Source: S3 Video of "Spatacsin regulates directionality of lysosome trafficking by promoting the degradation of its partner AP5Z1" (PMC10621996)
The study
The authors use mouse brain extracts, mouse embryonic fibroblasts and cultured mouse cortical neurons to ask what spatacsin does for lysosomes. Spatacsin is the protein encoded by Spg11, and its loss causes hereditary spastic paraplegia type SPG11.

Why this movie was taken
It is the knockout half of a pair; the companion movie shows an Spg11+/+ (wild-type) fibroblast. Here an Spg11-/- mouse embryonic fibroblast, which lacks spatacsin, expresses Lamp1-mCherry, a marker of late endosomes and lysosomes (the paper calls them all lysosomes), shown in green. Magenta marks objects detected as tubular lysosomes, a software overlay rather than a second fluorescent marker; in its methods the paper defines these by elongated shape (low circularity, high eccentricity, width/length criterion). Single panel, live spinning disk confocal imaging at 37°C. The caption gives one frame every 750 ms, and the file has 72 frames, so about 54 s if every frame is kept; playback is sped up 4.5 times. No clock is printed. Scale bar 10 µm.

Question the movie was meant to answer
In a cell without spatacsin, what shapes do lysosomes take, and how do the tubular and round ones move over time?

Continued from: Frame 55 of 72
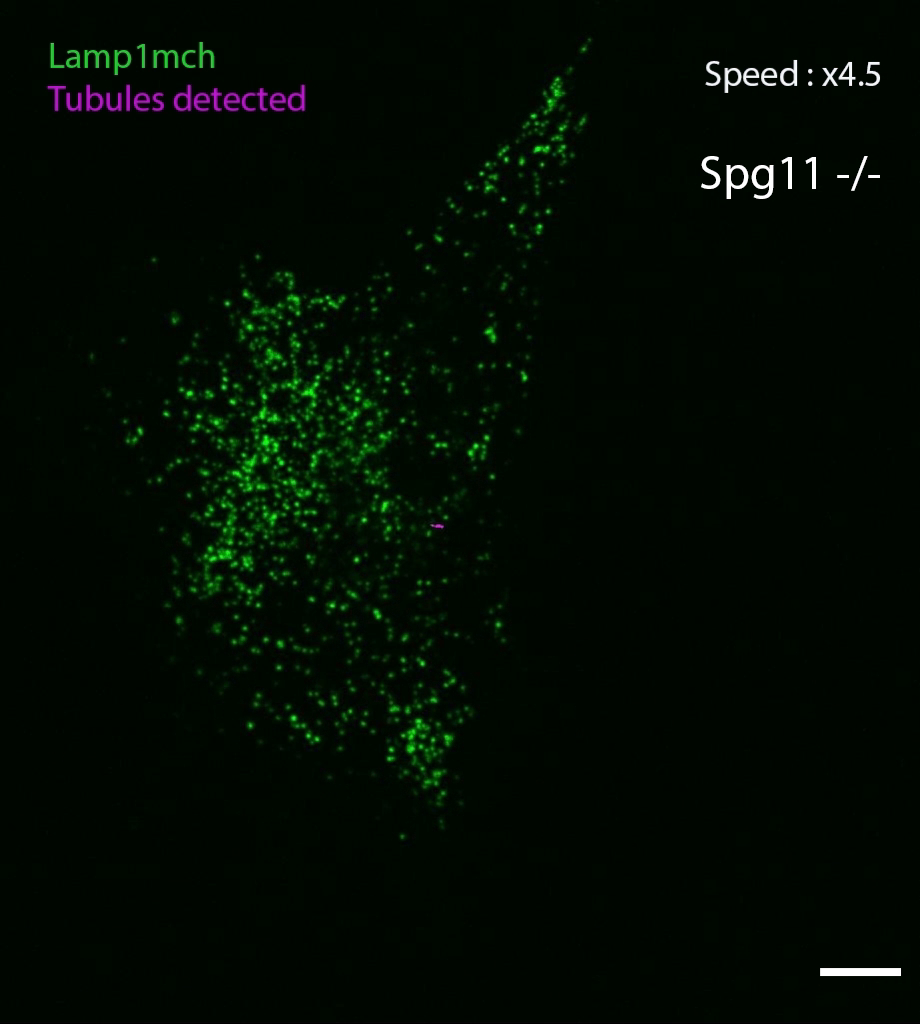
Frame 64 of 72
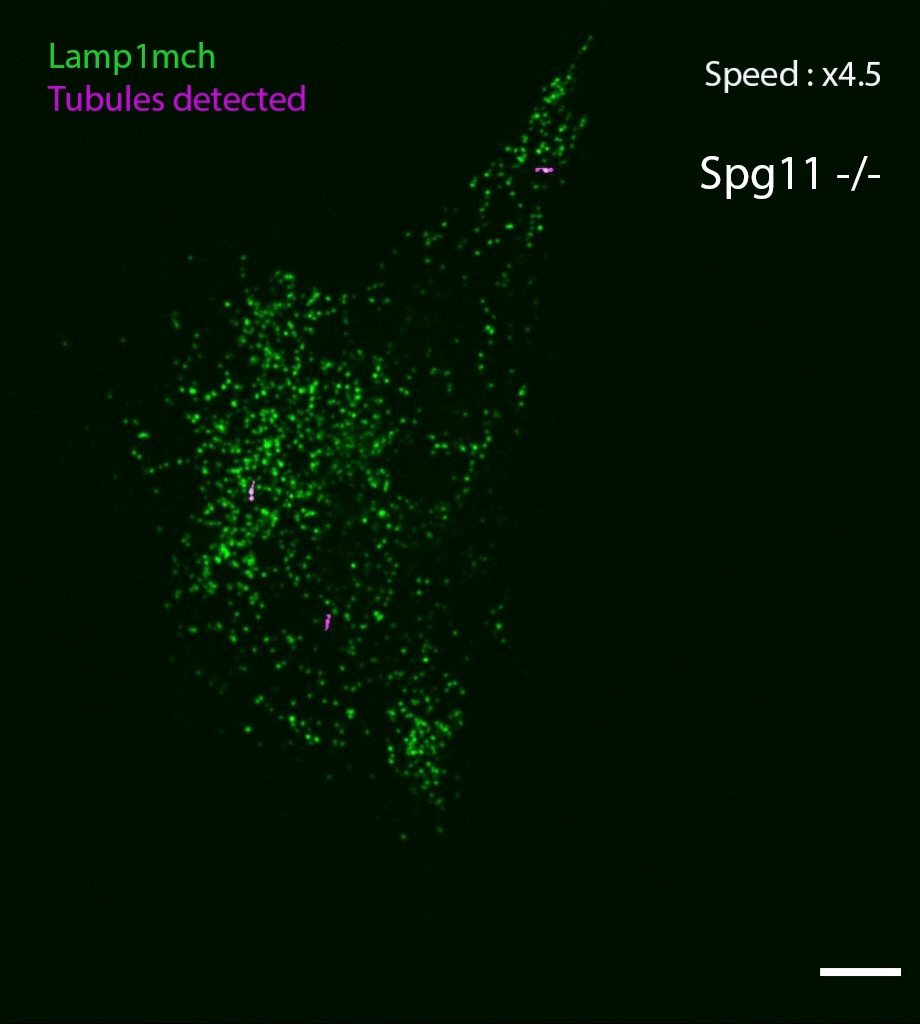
The rounded lysosome at this knockout cell's margin elongates again. For about the first 4 s it stays compact; over the last 3 s it stretches from about 2 to 2.5 µm, with a bright end and a thin extension, without meeting the criterion. So a lysosome can still re-form a short tubule without spatacsin, although slowly.

Detected tubules stay rare and short-lived, with one to three at a time over 6.75 s. A row of about four beads, about 3 µm long, keeps its place for 0.75 s and then drops out among persisting puncta; tethered round lysosomes fit. A bent row of 3–3.5 µm deeper in the cell body appears once. An object of about 2 µm in the sparser lower cell body persists across the last 0.75 s with the same angle. The new protrusion object lies about 10 µm from one flagged earlier at the tip, so it is probably a different structure.

Round lysosomes are clearly transported: only about half of the well-separated ones remain within 0.5 µm of their places. The one running from the protrusion's base continues about 5.5 µm inward at about 1 µm/s and joins others. An isolated one beyond the margin moves more than 4 µm inward, while a faint one ends about 3.5 µm farther out. Bidirectional transport therefore continues without spatacsin.

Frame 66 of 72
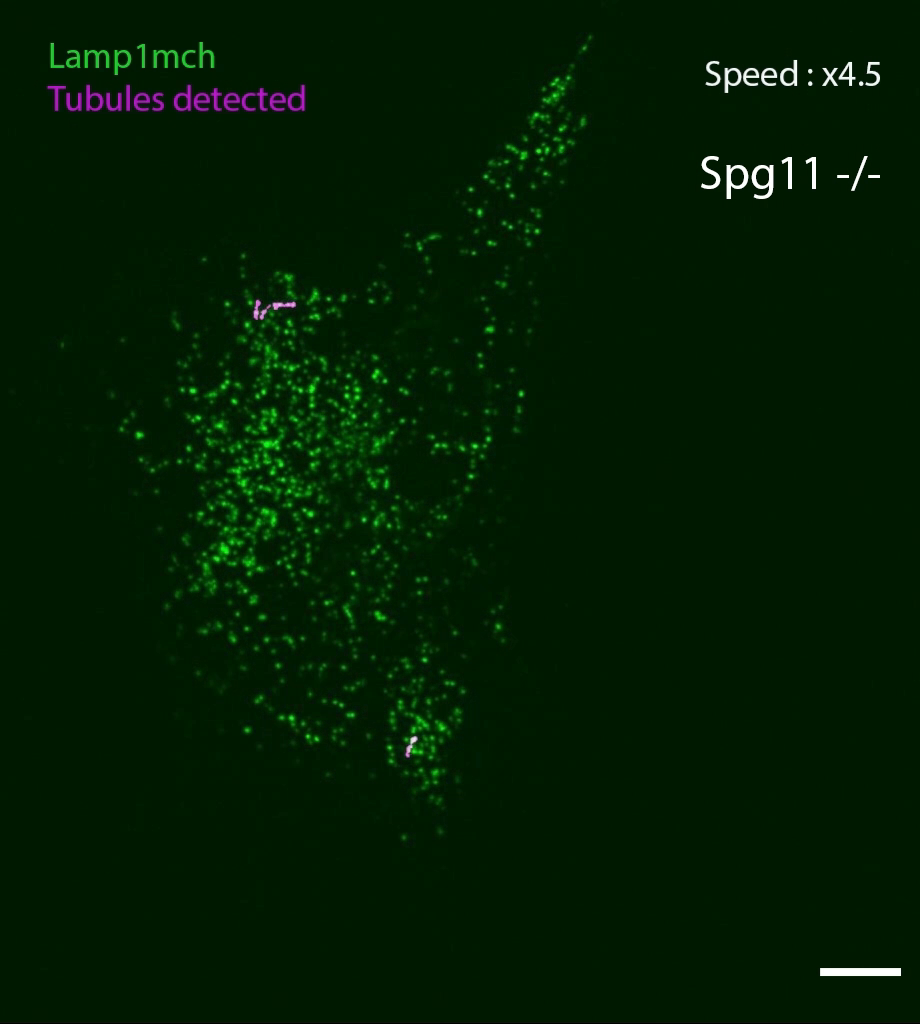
The knockout cell's flagged objects turn over completely again while its lysosomes remain mostly round. All three earlier detections are lost within 0.75 s, including the lower cell-body object that had just persisted. A single object about 2 µm long is then flagged near the edge of the cell body, some 6 µm from the nearest lost one, too far for plausible transport; it too is lost 0.75 s later.

A beaded row of about 3 µm with two shorter strands beside it now appears in the upper cell body, and another object of 2.5–3 µm appears in the end cluster. Lamp1 puncta already crowded both sites, so aligned round lysosomes are likelier than outgrowth or branching.

The criterion also misses elongated lysosomes. In the lower cell body, two round lysosomes come together and 0.75 s later form one continuous rod of about 2.5–3 µm, unflagged; fusion, docking end to end or stretching of one of them could each produce it. A faint curved strand near the protrusion's base and the margin lysosome, still about 2.6 µm long, are unflagged too. No scission or tubule transport is visible.

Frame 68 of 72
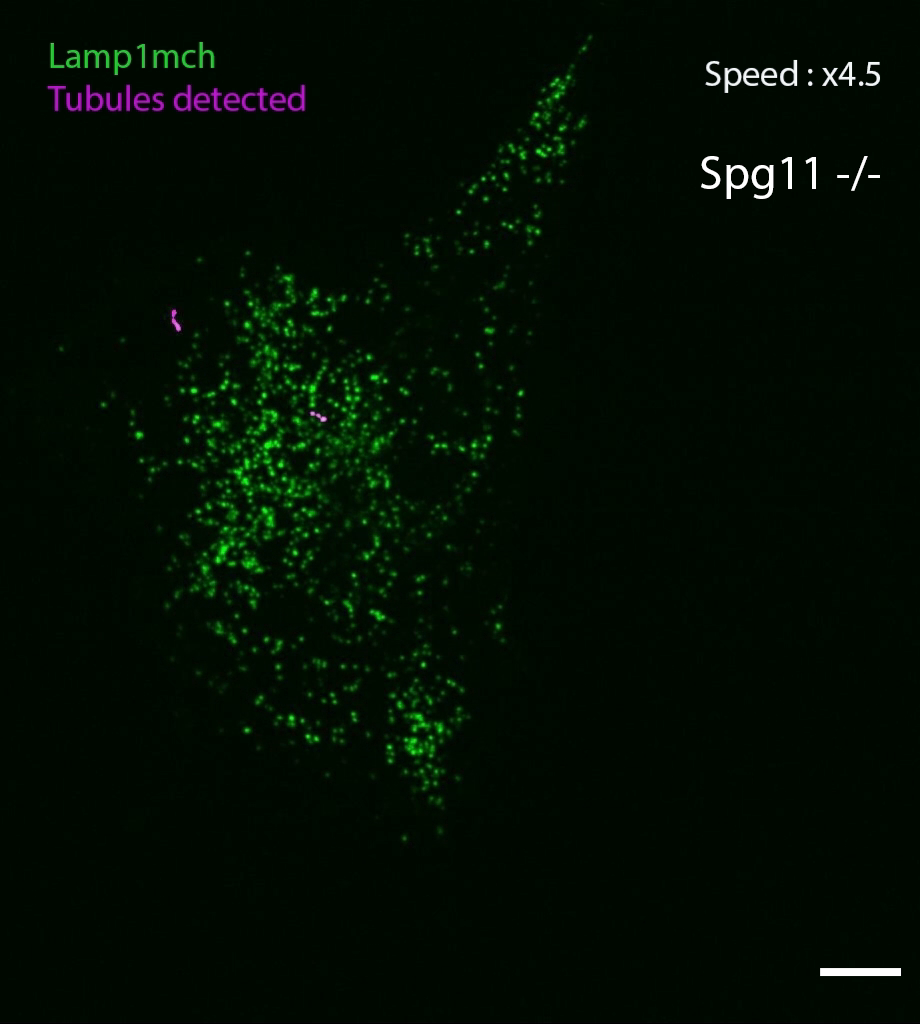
Without spatacsin, this cell keeps a true tubule at its sparse margin, which meets the criterion again as a smooth, bent object about 2.5–3 µm long. It is the lysosome that had rounded up and then slowly re-extended: its elongated Lamp1 signal already lay there unflagged, so detection marks a threshold being crossed rather than sudden outgrowth.

Other tubule-like objects drop out one by one. The two short strands beside the upper cell-body row are lost within 0.75 s, but the row itself keeps its site and roughly 2.5–3 µm length for that step before dropping out too. Losing the parts separately favours round lysosomes that lined up by chance over a branching tubule. In the central cell body, three beads spanning about 2 µm hold the same place and angle for two frames, which fits a tethered row or a short beaded tubule.

The unflagged rod in the lower cell body shortens to a body under 2 µm long with separate puncta trailing from its end. A tubule retracting or shedding pieces, or round lysosomes drifting apart, would look the same. The bright peripheral lysosome stays put, and no tubule visibly travels.

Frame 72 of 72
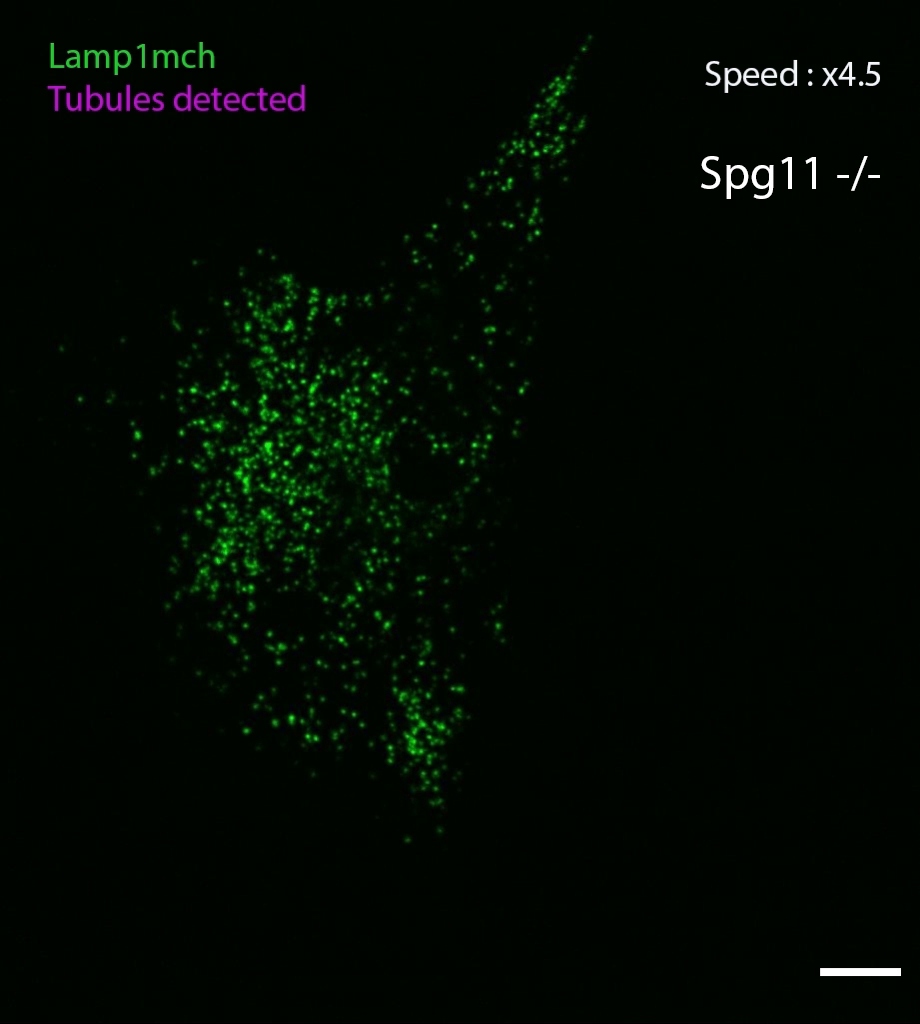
Without spatacsin, this cell ends with its lysosomes still predominantly round and with no object meeting the tubule criterion. Three single-frame detections of about 2–2.5 µm come and go before that, each more than 25 µm from the one before, so these are different structures, probably adjacent round lysosomes briefly aligning. The margin lysosome is no longer flagged but keeps an elongated form about 3 µm long, so zero detections does not mean zero tubules.

One isolated lysosome ends nearly 3 µm farther out, mostly through an early step, and another in the lower cell body finishes a straight inward run at about 1 µm/s, so motor-driven transport continues in both directions.

Across the movie, one lysosome convincingly remodels. It slims into a tubule and shifts outward, swells, retracts into a round body, then elongates again, with no visible scission. A peripheral lysosome also appears to part in two. Tubulation, limited tubule movement and round-lysosome transport are therefore not abolished here, while detected tubules stay few and brief. Whether that scarcity comes from losing spatacsin cannot be read from this cell alone.

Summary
Lysosomes are degradative organelles whose membranes also fuse, divide and form tubules. In other cells, motors pull these tubules out and move lysosomes along microtubules, and loss of spatacsin reduces tubule formation in fibroblasts [PMC6797781, PMC8632344]. In this spatacsin-null fibroblast, about 640 resolvable Lamp1-mCherry puncta filled the cell body, protrusion and opposite end throughout the roughly 53 s movie. Detected tubules averaged 2.5 per frame and ranged from none to a single-frame peak of about seven: five at 0 s, three at 9.75 s, seven at 37.5 s, four at 39 s, none at 53.25 s. Most lasted one or two frames among crowded puncta, fitting round lysosomes that briefly aligned; the repeated detection at the upper edge of the cell body resolved into separate beads between flags. The clearest true tubule lay at the sparse margin. It slimmed from a bulb with a tail (0–6 s), shifted about 1.6 µm outward (6–8.25 s), formed a central swelling with two arms (from 11.25 s), shortened and rounded up (about 33–40 s), and elongated again (45–53 s), without visible scission. Over a few seconds most lysosomes stayed nearly in place, but others made straight runs of 4–8 µm at about 0.5–1.5 µm/s, inward and outward.

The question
The movie answers largely for this cell. Lysosomes without spatacsin are overwhelmingly round, and only objects of about 1.5–5 µm occasionally meet the tubule criterion (frames 1, 14, 35 and 53; none in frames 26, 47 and 72). Most flagged objects drop out rather than travel. One tubule shifts a short way, retracts and re-forms (frames 8–12, 44–60 and 60–72). Round lysosomes mostly pause or shift locally, while some run for micrometres in both directions (frames 15–18, 18–25, 52–62 and 54–66). The companion wild-type cell, with a similar number of puncta in view, shows about 20 detected tubules per frame; more than half stay flagged near the same place in the next frame, against about a sixth here, and some apparent tracks exceed 3 µm, which no linked detection here does. This fits fewer and shorter-lived tubules without spatacsin, but it compares one cell with one cell. Dense puncta, 0.75 s sampling and a criterion that misses faint or bulbous tubules limit both counts.

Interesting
1. The margin lysosome can be followed in all 72 frames, although it is flagged in only eight. Its cycle of slimming, swelling, rounding up and re-extension without scission could mean that pulling still works but the tubule is not held or cut. Tilting out of focus could explain part of the rounding. Confidence is high that it is one lysosome, low for the cause. Faster volumetric imaging, dynamin inhibition and spatacsin re-expression would test this.

2. At about 22.5 s a small punctum leaves a peripheral lysosome, which loses about a third of its signal at that moment. Scission and release of a docked lysosome look alike. Confidence is high for the separation, low for scission. A luminal dye that marks shared content, imaged faster, would separate them.

3. Peripheral lysosomes step more than interior ones: about 16% move over 0.5 µm per frame against about 8%. In other cells a perinuclear cloud is also less mobile than the periphery, held by an endoplasmic reticulum system [PMC4930482]. Crowding also makes interior steps harder to follow. Confidence is moderate. Sparse photoactivation in both regions, with kinesin or dynein inhibition, would help.

